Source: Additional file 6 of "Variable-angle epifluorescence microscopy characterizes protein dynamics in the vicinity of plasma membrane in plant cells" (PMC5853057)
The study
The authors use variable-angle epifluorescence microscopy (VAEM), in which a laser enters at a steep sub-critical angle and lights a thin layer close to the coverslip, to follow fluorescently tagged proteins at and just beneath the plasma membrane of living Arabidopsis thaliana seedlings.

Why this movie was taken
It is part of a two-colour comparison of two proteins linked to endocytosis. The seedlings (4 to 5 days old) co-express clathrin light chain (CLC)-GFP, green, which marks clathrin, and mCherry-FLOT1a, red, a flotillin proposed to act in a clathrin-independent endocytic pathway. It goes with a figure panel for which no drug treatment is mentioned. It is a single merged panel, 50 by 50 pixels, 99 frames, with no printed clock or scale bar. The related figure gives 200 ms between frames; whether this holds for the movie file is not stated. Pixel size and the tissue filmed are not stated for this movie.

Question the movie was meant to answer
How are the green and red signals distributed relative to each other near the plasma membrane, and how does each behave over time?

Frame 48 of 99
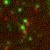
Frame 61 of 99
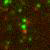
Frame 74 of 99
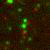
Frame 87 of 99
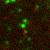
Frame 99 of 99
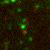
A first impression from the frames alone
A FLOT1a spot breaks up and a CLC spot then occupies almost the same place. Seen: the lone mCherry-FLOT1a spot is visible to about frame 45, is drawn out toward the cluster and nearly lost at frame 48. From about frames 51-54 a faint CLC-like spot sits within about 1-2 pixels of the old site and is seen again in many later frames up to frame 99. A second faint mixed or brownish spot appears a few pixels nearer the cluster. The notes recorded the FLOT1a loss but not the CLC spot that followed. Inference: a flotillin domain may disperse or split and leave a site that clathrin then uses, which would be an ordered succession, not just two independent neighbours. Alternatives are a dim CLC spot unmasked when the red signal vanished, an endosome arriving by chance, or coarse colour coding. It is one event at low signal.

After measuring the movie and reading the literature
A flotillin spot probably slides off a clathrin neighbour
In one event, a flotillin spot that seemed to break up and be replaced by clathrin probably slid about 0.6 micrometres towards a nearby cluster, leaving behind a dim clathrin spot that the paper's separate-channel pictures already appear to show while the flotillin was still there.

Two tests that this claim needs could not be run: raw separate channels are not available as data, and no other movie has this protein pair. Everything below is one event in one cell.

Flotillin and clathrin mark separate endocytic routes, so a flotillin domain giving way to clathrin would be of interest. The first reader was right that the lone red spot leaves its place at about frames 44-50 and that a faint greenish spot is seen nearby afterwards. The spot does not clearly break up, however. A two-spot fit follows the red from about (22,39) at frames 43-45, through (23.2,37.6) at 47-49, to (24.3,36.8) at 49-51, where it stays to about frame 75. The red channel of Fig. 2c, which shows this field, has the same move between its fifth and sixth panels. The 'second brownish spot' is best read as the same punctum after sliding about 4 pixels, roughly 0.6 um by the figure's bar.

Did clathrin come afterwards? Two printed panels say no: in Fig. 2c panels 4 and 5 a faint green spot already lies about 1.5 pixels from the red one, and it remains in panel 6. That evidence is faint, and the panels are matched to frames of about 31, 41 and 51 by eye.

Some measurements go the other way. In the merged movie, green at the exact late position is low in frames 38-46 and higher in 51-58, although green was also there in frames 1-36. Compression mixes the colours, so a real brightening of clathrin as flotillin left is not excluded. Red normalised to background falls from 0.73 to 0.44-0.52 with the move, more than in a stationary spot (0.80 to 0.59), so partial loss is possible. Most windows with red rises as large as that at the new position sit on green spots.

I put sliding at about 80%, clathrin already present at about 70%, and both together at about 65%. Other red spots in the movie (5 measured) mostly fade in place and give no second case. A green neighbour within 2 pixels is not rare: 9% of positions qualify.

The paper states that some FLOT1a puncta are laterally mobile, citing this movie, and Fig. 3 gives about 80% of clathrin puncta as adjacent to flotillin. Later tracking also reports lateral Flot1 motion. What is seen is movement; cause and any link to clathrin are untested.

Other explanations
1) Flotillin disperses or leaves and clathrin then takes the site. For: movie green at the late spot rises from frames 38-46 to 51-58. Against: green is already beside red in Fig. 2c panels 4-5, movie green was also present in frames 1-36 (bleed-limited), and red reappears 4 px away. About 0.08. A weaker form, clathrin present but brightening as flotillin leaves, cannot be excluded without raw channels.
2) FLOT1a splits or partly disperses. For: normalised red drops 0.73 to 0.44-0.52; red 15-18 stays at the old site. Against: a stationary red spot falls 0.80 to 0.59; the remaining signal has the colour ratio of green spots (0.66); Fig. 2c panel 6 shows no red remnant at the old site. About 0.15.
3) Original bleaches and another red spot arrives. For: strong bleaching (background 113 to 32). Against: intermediate positions fit one track. About 0.07.
4) Chance adjacency: about 9% of interior positions lie within 2 px of a green peak; compatible with the best explanation.
5) Codec colour mixing distorts the green time course and could add to red at (24,37), but Fig. 2c's separate red channel also shows the move.

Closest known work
Nearest: PMC5853057 (source, opened): states lateral mobility of FLOT1a citing this movie, and adjacency to CLC; left over is only the detail of one spot leaving one neighbour.
PMC9127874 (opened, passages): VA-TIRFM tracking of AtFlot1 foci, wide motion and lateral diffusion; the passages read do not address CLC.
PMC7084554 (opened, passages): Flot1-GFP lateral dynamics and sterols; no two-colour CLC imaging in the passages read.
PMC8621756 (opened, passages): CLC-GFP and microdomain endocytosis under hyperosmotic stress; no site-level succession in the passages read.
PMC10329380 (opened, one passage): kymograph method; no such pair in it.
Searches 15, 16, 17 and 22 gave no title or opening describing flotillin-to-clathrin succession at one site.

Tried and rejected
Fixed-ratio unmixing (0.23, 0.35, 0.5) leaves green before and after, but depends on the assumed bleed. Summed red in a box is dominated by background gradients. Pooled red losses: 5 other red spots mostly fade in place, so they do not test what follows a departure. My earlier statement of no green gain was too strong and is narrowed: it holds for the original-red-site window, not for windows on the late green spot. Repeated frames: none. Drift: left green spots shift about 1 px downwards, opposite to the red move.

